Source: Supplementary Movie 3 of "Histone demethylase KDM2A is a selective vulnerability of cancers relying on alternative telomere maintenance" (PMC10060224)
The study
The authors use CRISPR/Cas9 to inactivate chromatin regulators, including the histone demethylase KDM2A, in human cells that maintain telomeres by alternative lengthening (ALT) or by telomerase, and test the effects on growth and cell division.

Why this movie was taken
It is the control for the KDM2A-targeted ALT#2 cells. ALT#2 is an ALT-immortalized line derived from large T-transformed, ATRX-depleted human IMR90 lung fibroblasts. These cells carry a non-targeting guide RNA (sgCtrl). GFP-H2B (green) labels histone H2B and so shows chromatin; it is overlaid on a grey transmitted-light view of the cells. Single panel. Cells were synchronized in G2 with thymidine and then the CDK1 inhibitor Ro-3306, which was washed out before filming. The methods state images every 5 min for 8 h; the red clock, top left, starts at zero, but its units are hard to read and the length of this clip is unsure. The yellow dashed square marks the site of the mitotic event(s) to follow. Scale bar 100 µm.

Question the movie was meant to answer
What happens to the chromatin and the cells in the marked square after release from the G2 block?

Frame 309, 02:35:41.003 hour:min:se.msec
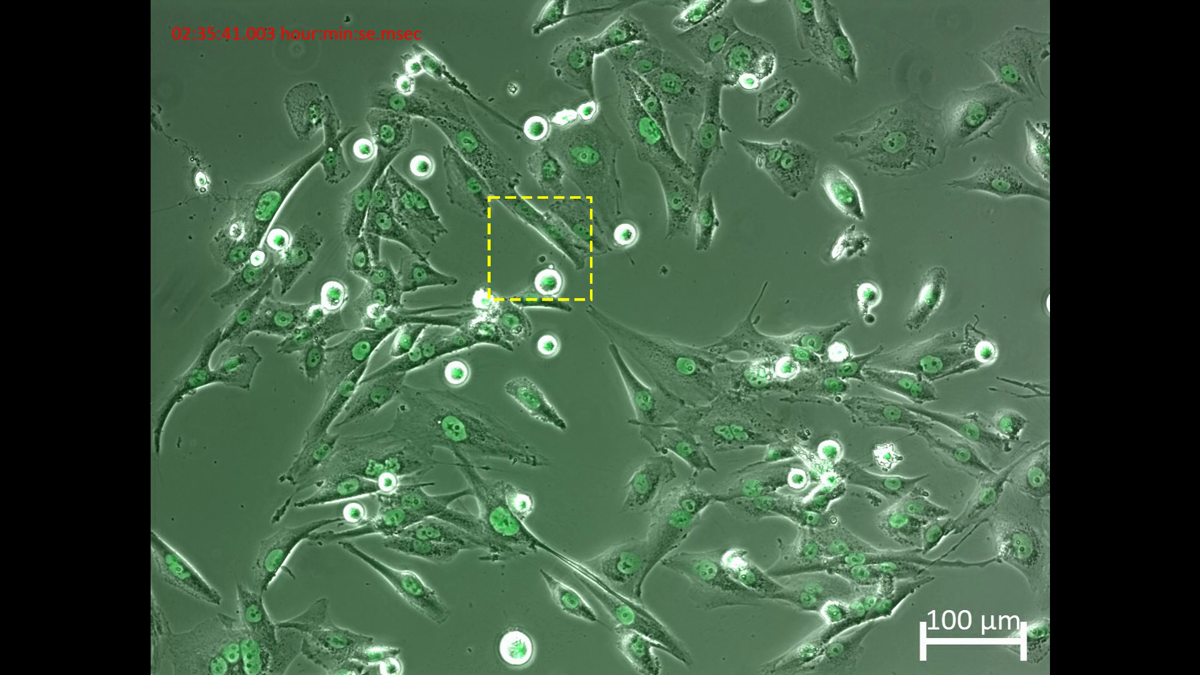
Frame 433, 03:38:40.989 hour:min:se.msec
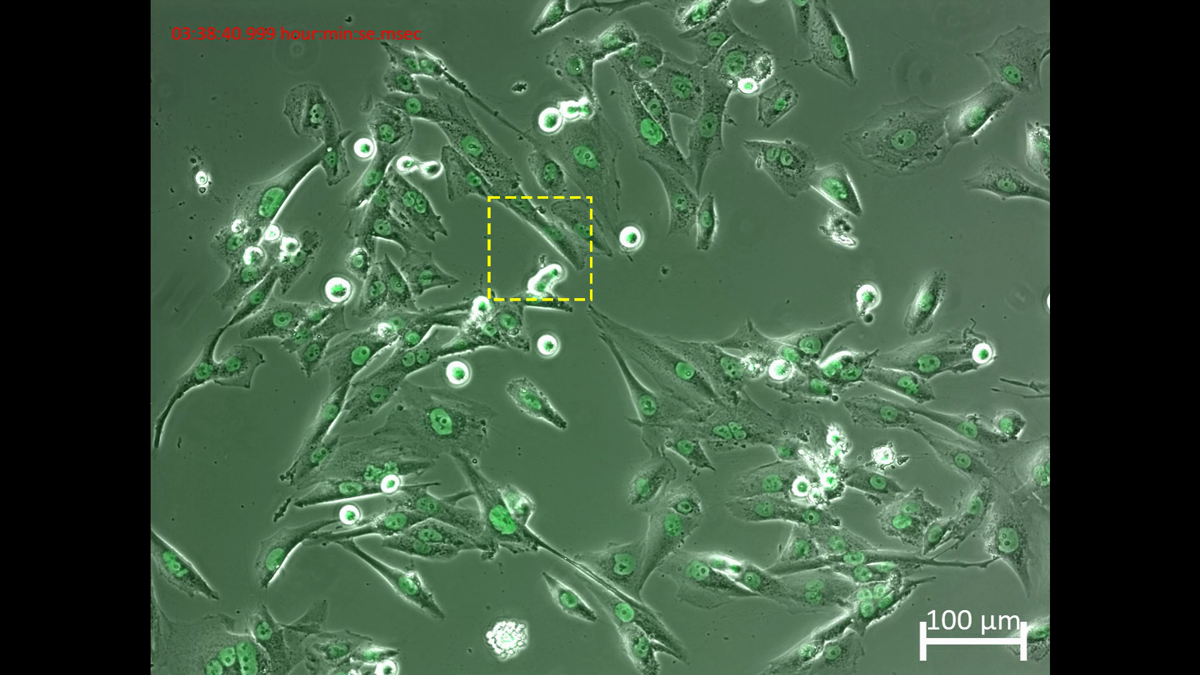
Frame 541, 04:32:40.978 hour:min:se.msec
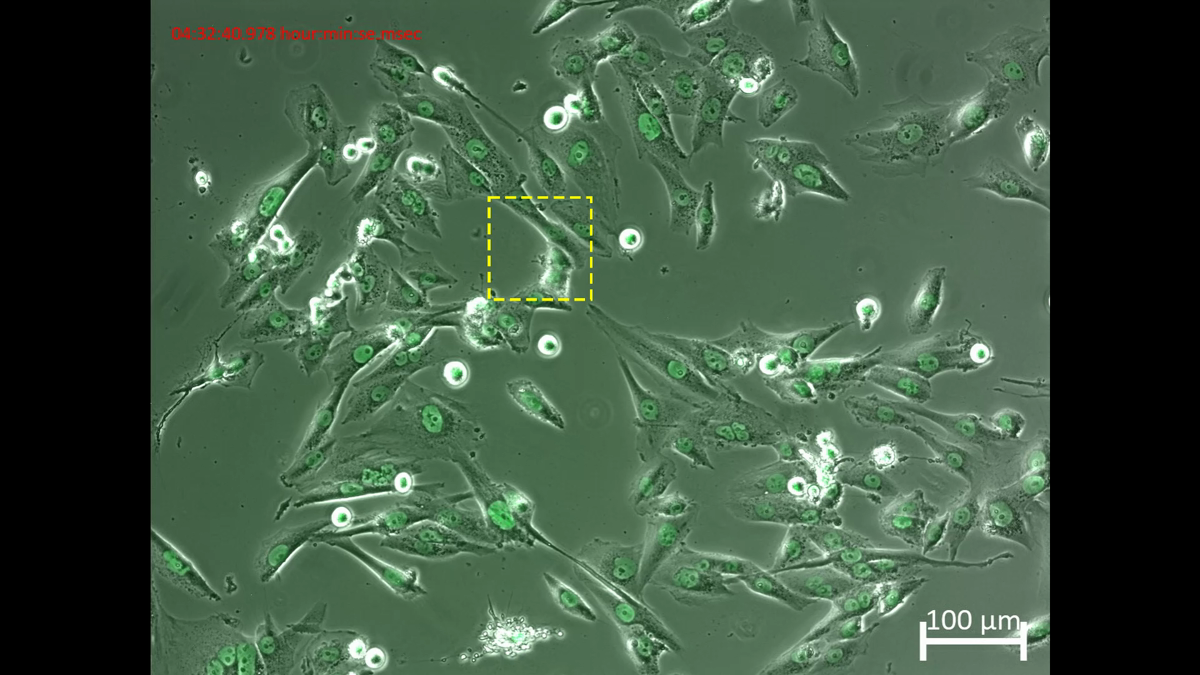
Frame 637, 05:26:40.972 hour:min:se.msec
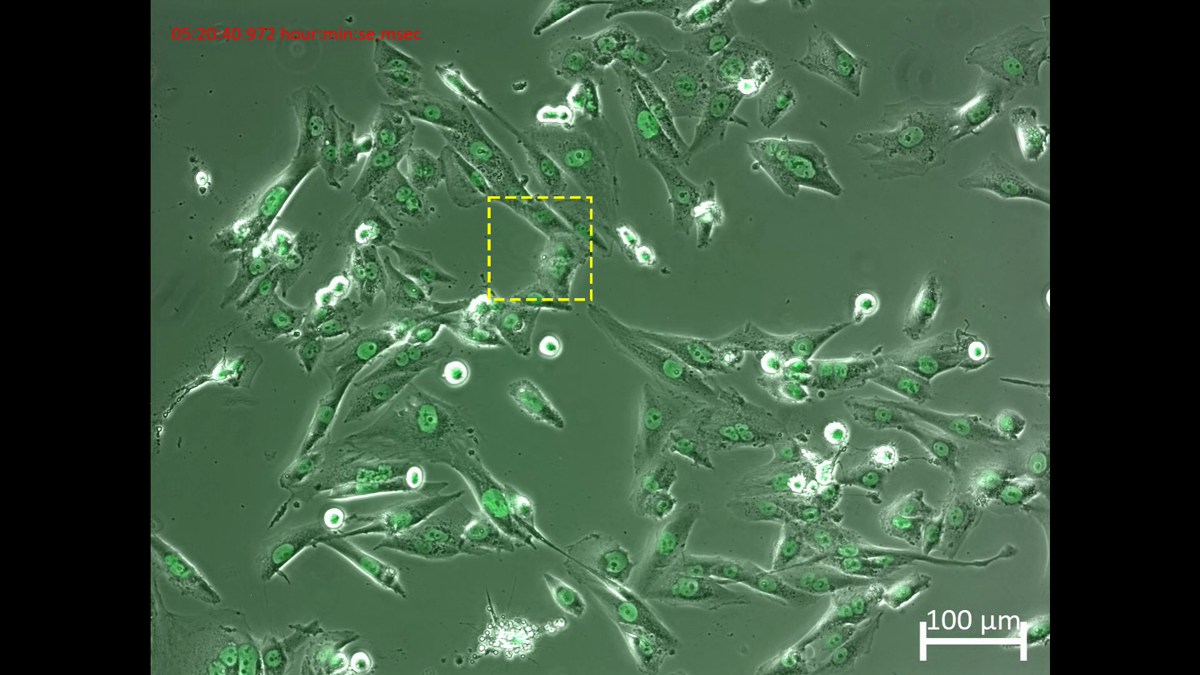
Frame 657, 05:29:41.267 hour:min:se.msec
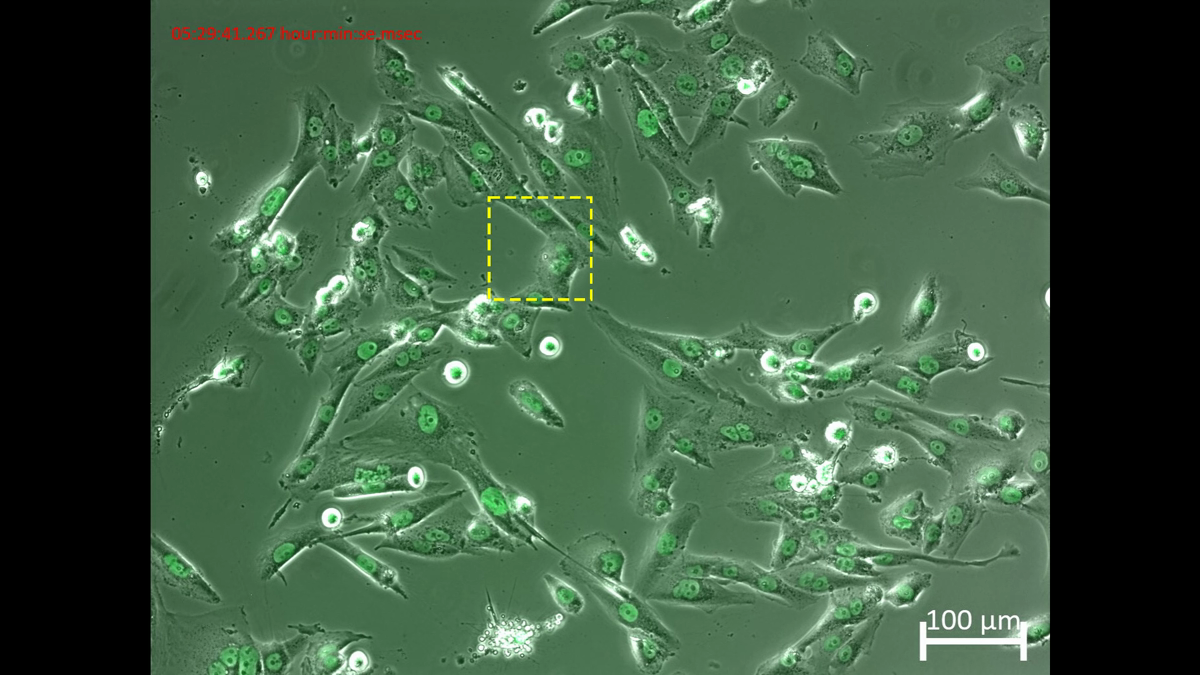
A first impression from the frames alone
Control divisions furrow, hold for about 45 to 100 minutes, then merge back into one body. The frames show at least six pairs losing their waist or seam and ending as one outline. The delay from two lobes to merging is fairly uniform: about 45 min in the upper-left and first right-hand pairs, about 70 min below the square, and 65 to 100 min in the marked cell and the pairs above and right. Failures of ring assembly usually show up sooner, so a late reversal suggests the ring closes and abscission then fails. No pair in these frames clearly separates into two independent, migrating daughters. Inference: chromatin trapped in the furrow, weak adhesion or long mitotic delay may destabilise the intercellular bridge. If this is common, the sgCtrl line has a high binucleation background against which any KDM2A effect must be read.

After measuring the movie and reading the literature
Some control cell divisions seem to reverse
Six of eleven divisions followed in this control film pinched into two lobes and, 50 to 105 minutes later, looked like one cell with two nuclei (four of the six clearly), but without a membrane marker overlap of two cells cannot be ruled out, at least one similar-looking pair later proved to be two cells, and late reversal of division is already known.

The deciding test, a membrane or midbody marker in unsynchronised cells, cannot be run on these films. What can be said is narrower than the first reader claimed.

I followed eleven dividing cells at 3-min steps. Six pinched into two lobes and later looked like one body with two nuclei; four are clear and two crowded. Two gave two cells and three are unclear. The marked cell furrows at 213-219 min, shows a seam between its nuclei until about 312 min, loses it by 320-330 min and ends as one broad outline. The others take about 54 to 100 min. In the upper-left pair the seam falls from 163 to 33 between 240 and 267 min; in the right-hand pair from 173 at 369 min to -9 at 423 min, while the body is still round.

Several results go against merging. One lower-left pair looked merged for hours yet showed two outlines by 432-468 min. Once cells are flat, my seam measure gives equally low values in a Movie 1 pair that keeps a visible line, and higher values in a Movie 4 pair that looks merged. The waist measure recovers in a pair that gave two cells much as in one that merged. The marked cell's merging rests on eye alone.

The delay is not uniform, spanning two-fold. The waist is not held either: in the upper-left pair it is tight for only minutes, and it is the seam that persists.

The behaviour is not confined to this line: one KDM2A-depleted ALT#2 pair and two non-ALT IMR90-T pairs look the same, while square-marked cells in Movies 1 and 5 separate. No cause is tested. Long rounding does not sort the outcomes, and no thick chromatin bridge is seen in two clear pairs, though that test is weak.

Fig. 5 and Supplementary Fig. 10 plot abnormal mitosis, about 18% in ALT#2 controls, without separating out late merging; the ALT#2 example stops at 04:15, about an hour before the marked cell merges. How the authors scored such cells is unknown, and their main contrast (about 18% against 84%) is far larger and concerns segregation and death.

Late furrow regression is known, filmed with H2B-GFP in mammary cells with telomere dysfunction (PMC3343085) and seen in re-attached large T fibroblasts (PMC6702736). I put regression in the four clear pairs at about 55% and overlap of two daughters at about 35%. What is left as new is one more example, in an ALT control line: a new case of a known kind.

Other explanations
1. Normal division, daughters re-apposed or stacked, seam hidden. For: pair L; a flat Movie 1 pair with a visible line gives seam values as low as merged cells. Against: in the marked cell and the Movie 4 pair one outline with central nuclei persists 2.5-4.5 h. About 35% for the clear pairs, higher for crowded ones.
2. Chromatin in the furrow causes regression (the first reader). For: known mechanism (PMC3343085); aberrant E1 and lobed nuclei. Against: green between the lobes of A and F is near or below background until the nuclei come together. Weak test: halo corrupts it and thin bridges would be missed. About 20% as main cause.
3. Long mitotic delay or drug aftermath. For: many long-rounded cells, same protocol throughout. Against: rounding length does not sort the outcomes. B, which gave two cells, was tracked round for at least 156 min; of the merged pairs F had 234 but the marked cell's longest track is 96 min and C's 66 (minimum values, tracks break). No unsynchronised control. About 25% as contributor.
4. Weak re-adhesion. For: lobes stay round before merging; large T fibroblast precedent (PMC6702736). Against: fibronectin-coated wells. Untested. About 25% as contributor.
5. Refocus or repeated frames: touches L, the first right-hand pair and one Movie 5 pair; under 5% for the clear pairs.
Causes 2-4 can coexist and all are untested.

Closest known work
Nearest: PMC3343085 (opened), H2B-GFP films of human mammary epithelial cells with telomere dysfunction. Normal ingression in about 13 min, then binucleation at 34.3 +/- 8.1 min or 4.6-12 h after anaphase, by furrow regression around unbroken chromatin bridges. Same: late regression after full-looking ingression. Different: not ALT, bridges seen; here 50-105 min, no bridge seen.
PMC6702736 (opened): BJ fibroblasts with SV40 large T; most adherent cells complete abscission 2-3 h after plating, detached lobes persist, and some become binucleate by furrow regression on re-adhesion. Same: large T human fibroblasts. Different: held in suspension.
Abstracts only, not opened: PMC5192180, PMC5823655, PMC8699595, PMC12217976.
Left as new: only an example of this behaviour in an ATRX-depleted IMR90 ALT control (6 of 11 selected pairs). Two ALT/cytokinesis searches returned no such report; a limited search.

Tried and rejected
- Waist index as clock or discriminator: rejected; lobes re-appose within about 15 min, pair B (two cells) recovers like A, thresholding fails in flat or crowded cells, C invalid.
- Seam brightness as discriminator in flat cells: rejected; overlaps between merged and unmerged pairs. Useful only for dating loss in A and F.
- Automatic tracing of the marked cell: unusable after about 330 min.
- Green signal between lobes as bridge test: weak, corrupted by halo.
- Rounding length as predictor: does not sort outcomes.
- Uniform delay, no separating pair, ALT-only or control-only effect: not supported.
- Failure-rate comparison between lines: not attempted; detection incomplete, fields crowded. The tool budget is spent, so Movies 2 and 6 remain unscored.

